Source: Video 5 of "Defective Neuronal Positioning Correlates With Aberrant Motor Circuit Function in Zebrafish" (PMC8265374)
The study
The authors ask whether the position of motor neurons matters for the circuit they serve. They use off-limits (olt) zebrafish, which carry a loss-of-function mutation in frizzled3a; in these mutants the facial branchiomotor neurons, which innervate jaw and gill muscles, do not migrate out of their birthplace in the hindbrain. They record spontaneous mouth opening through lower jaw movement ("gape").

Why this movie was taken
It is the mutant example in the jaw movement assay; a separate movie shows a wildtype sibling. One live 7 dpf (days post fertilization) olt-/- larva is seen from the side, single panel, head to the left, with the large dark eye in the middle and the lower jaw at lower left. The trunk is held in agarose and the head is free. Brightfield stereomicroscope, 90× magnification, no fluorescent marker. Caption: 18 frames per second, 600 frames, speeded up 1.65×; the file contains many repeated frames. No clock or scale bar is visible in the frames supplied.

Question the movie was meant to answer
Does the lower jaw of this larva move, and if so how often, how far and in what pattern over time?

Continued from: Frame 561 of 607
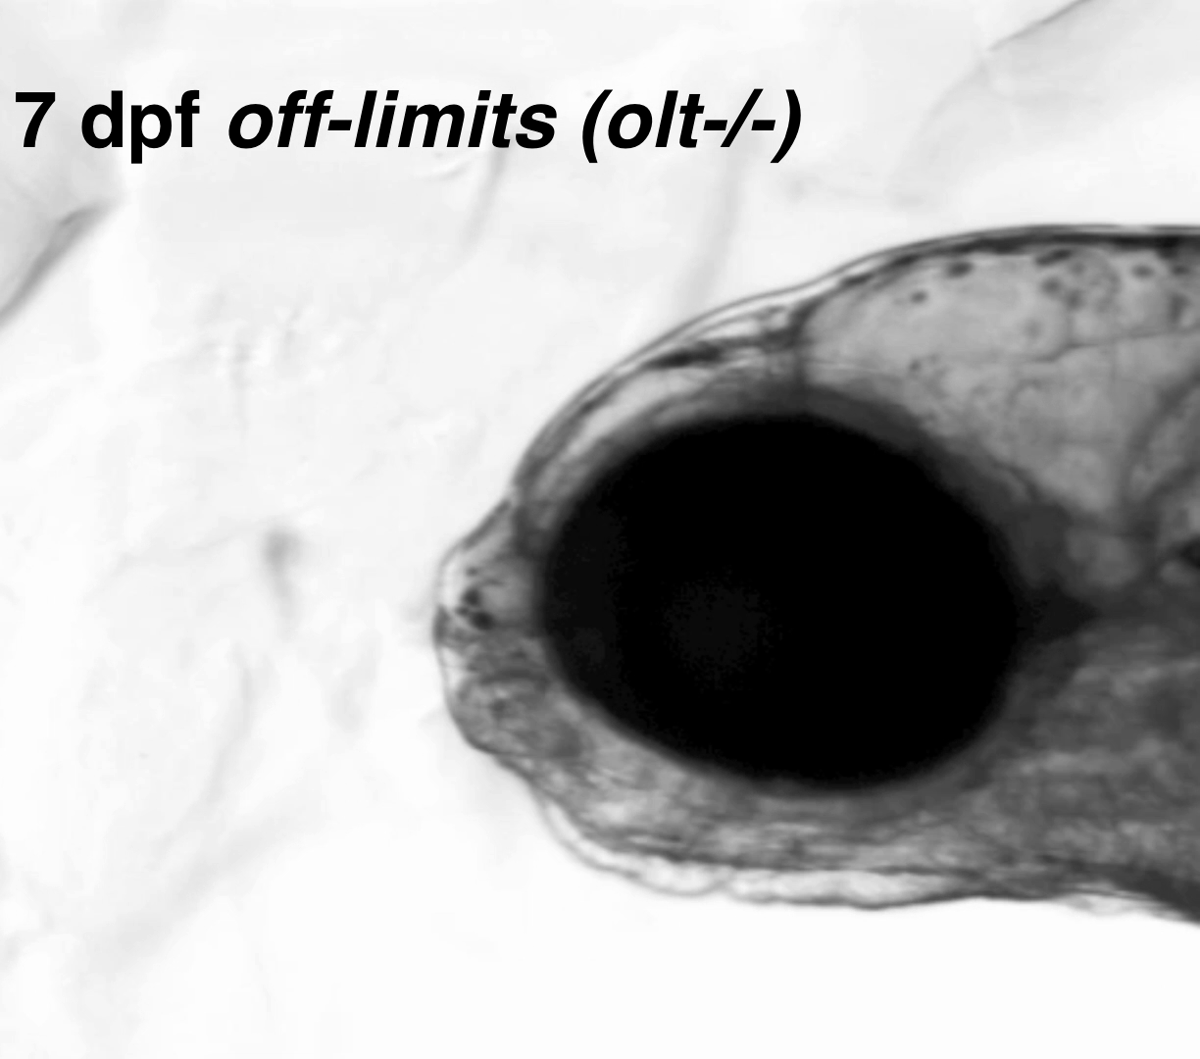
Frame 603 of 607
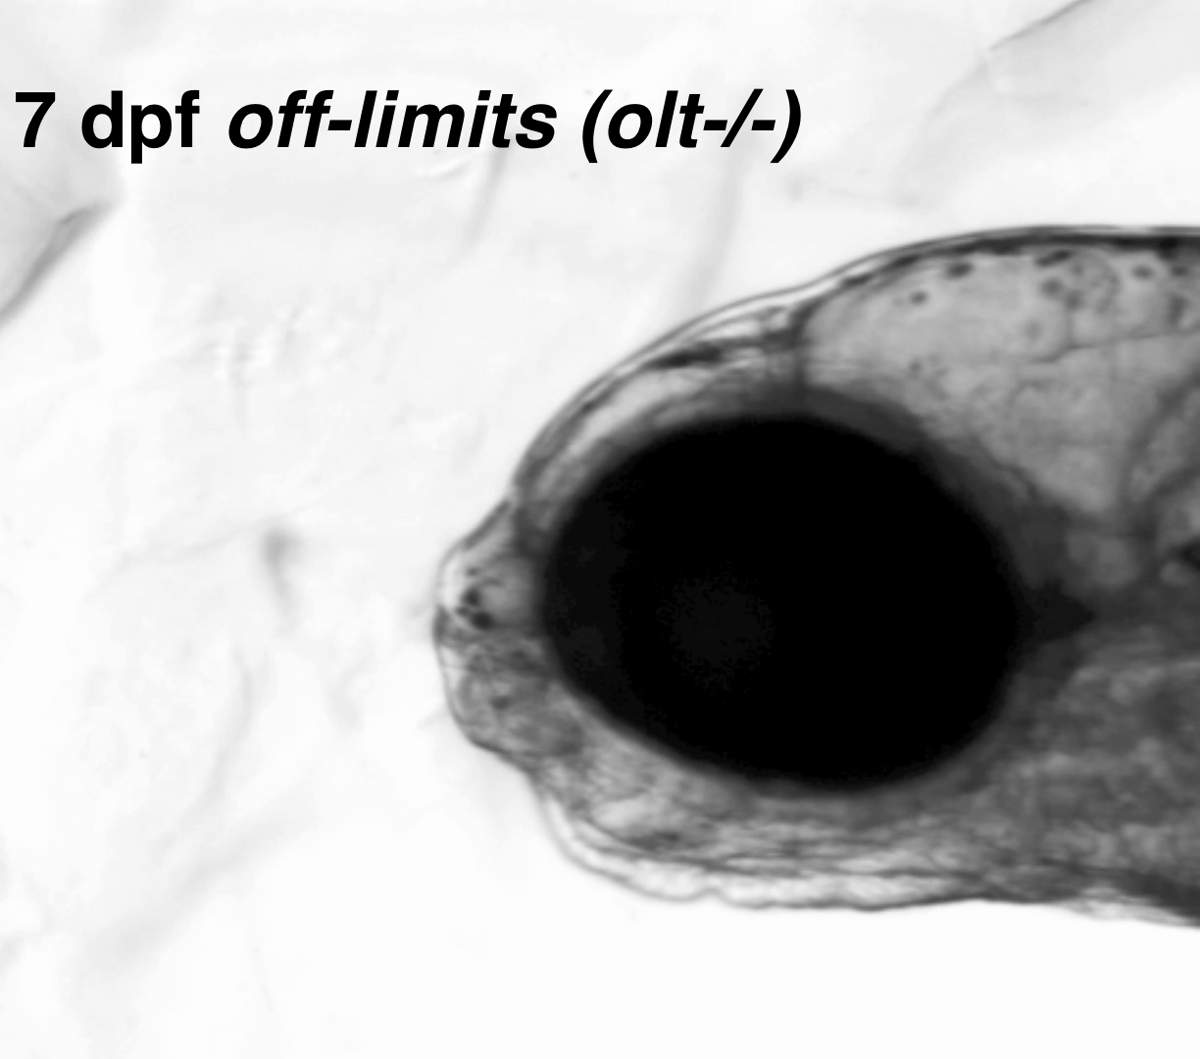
The larva closes its mouth only slowly and incompletely after the fourth gape. The jaw, left about a quarter open, creeps upward over about 2.3 seconds and still sits slightly lower than its usual closed position at the current frame. The hyoid floor sinks a little further behind it and fills out, with no new stroke, while the eye is still.

Earlier gapes shut within one or two exposures, so this slow creep suggests that the adductors fell silent early and that elastic recoil finished the movement, or that the opening muscles kept a low tone. Jaw position alone cannot separate these. A follow-up gape, if any, would have to be brief enough to fall between exposures a third of a second apart.

Near the movie's end, then, this mutant has been caught with its mouth wide open four times in about 33 seconds, at uneven intervals, with one further partial opening and several hyoid strokes between. Facial neurons held at their birthplace do not abolish gaping, but trigeminal and hypobranchial pools may carry much of it.

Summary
The larva's lower jaw is a hinged cartilage lever. In zebrafish, trigeminal motor neurons close it through the adductors. The protractor hyoideus, a fusion of intermandibularis posterior and interhyoideus with trigeminal and facial supply, raises the hyoid and can lower the jaw, and the hypobranchial sternohyoideus depresses the hyoid and helps open the mouth (PMC2270811). In this mutant the facial neurons stay at their birthplace, and jaw and hyoid movement is the only readout of their output.

The movie spans about 33 seconds of the animal's time but holds only about 100 distinct exposures, one every third of a second. The larva was caught with its mouth wide open four times: just before frame 137 (7.0 s), at frame 359 (19.7 s), at frame 451 (24.6 s) and just before frame 561 (30.4 s). It was also slightly open at frame 311, and did not quite shut after the fourth gape. Between gapes the throat floor rested low and rounded, or lifted in strokes of about a second.

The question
Yes, the lower jaw moves. Wide gapes were caught at uneven intervals of 12.6, 4.9 and 5.8 seconds, with no sustained rhythm. This is a minimum: the gapes of another 7 dpf larva from the study, filmed at full rate, stay more than half open for only about 0.14 seconds and recur every 0.75 seconds or so, and openings that short would often be missed here. In each of the four, the jaw's underside drops by about 6% of the eye's length and its upper margin lies about a tenth of an eye length below the snout. The wildtype sibling movie, with the same sparse exposures, shows roughly twenty openings against four wide ones here, and its gapes are not obviously larger. So misplaced facial neurons do not abolish gaping. In this pair the difference lies in how often the mouth opens, but one larva of each genotype cannot establish it, and the facial neurons' own contribution is unseen.

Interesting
1. The four wide gapes had nearly the same extent despite uneven timing. The circuit may fire a fixed motor burst, so that a defect would lower rate more than size. Confidence is low to moderate, with four gapes in one larva, each caught once; high-speed tracking across many mutants and siblings would test it.

2. The throat floor lifted by about 6% of the eye's length as the mouth closed at frames 317, 365 and 457, and at 457 the lift came before the jaw had shut. No such lift was seen after the first and fourth gapes. Hyoid elevators, partly supplied by the misplaced neurons, may be recruited on some cycles and not others. Confidence is moderate for the movement, low for the muscles. Calcium imaging of the protractor hyoideus and hyohyoideus, or ablating the facial neurons, would test it.

3. The floor also lifted about eight times with no open mouth caught, for instance before frames 123, 213, 293 and 443. When a drifting speck was in view (two of these lifts), it jumped toward the head each time. These could be pump strokes or parts of missed gapes; in the larva filmed at full rate the floor lifts briefly just before the jaw opens, so a lift need not be a gape's tail. Confidence is low; filming this mutant at full rate with particles in the water would separate them.

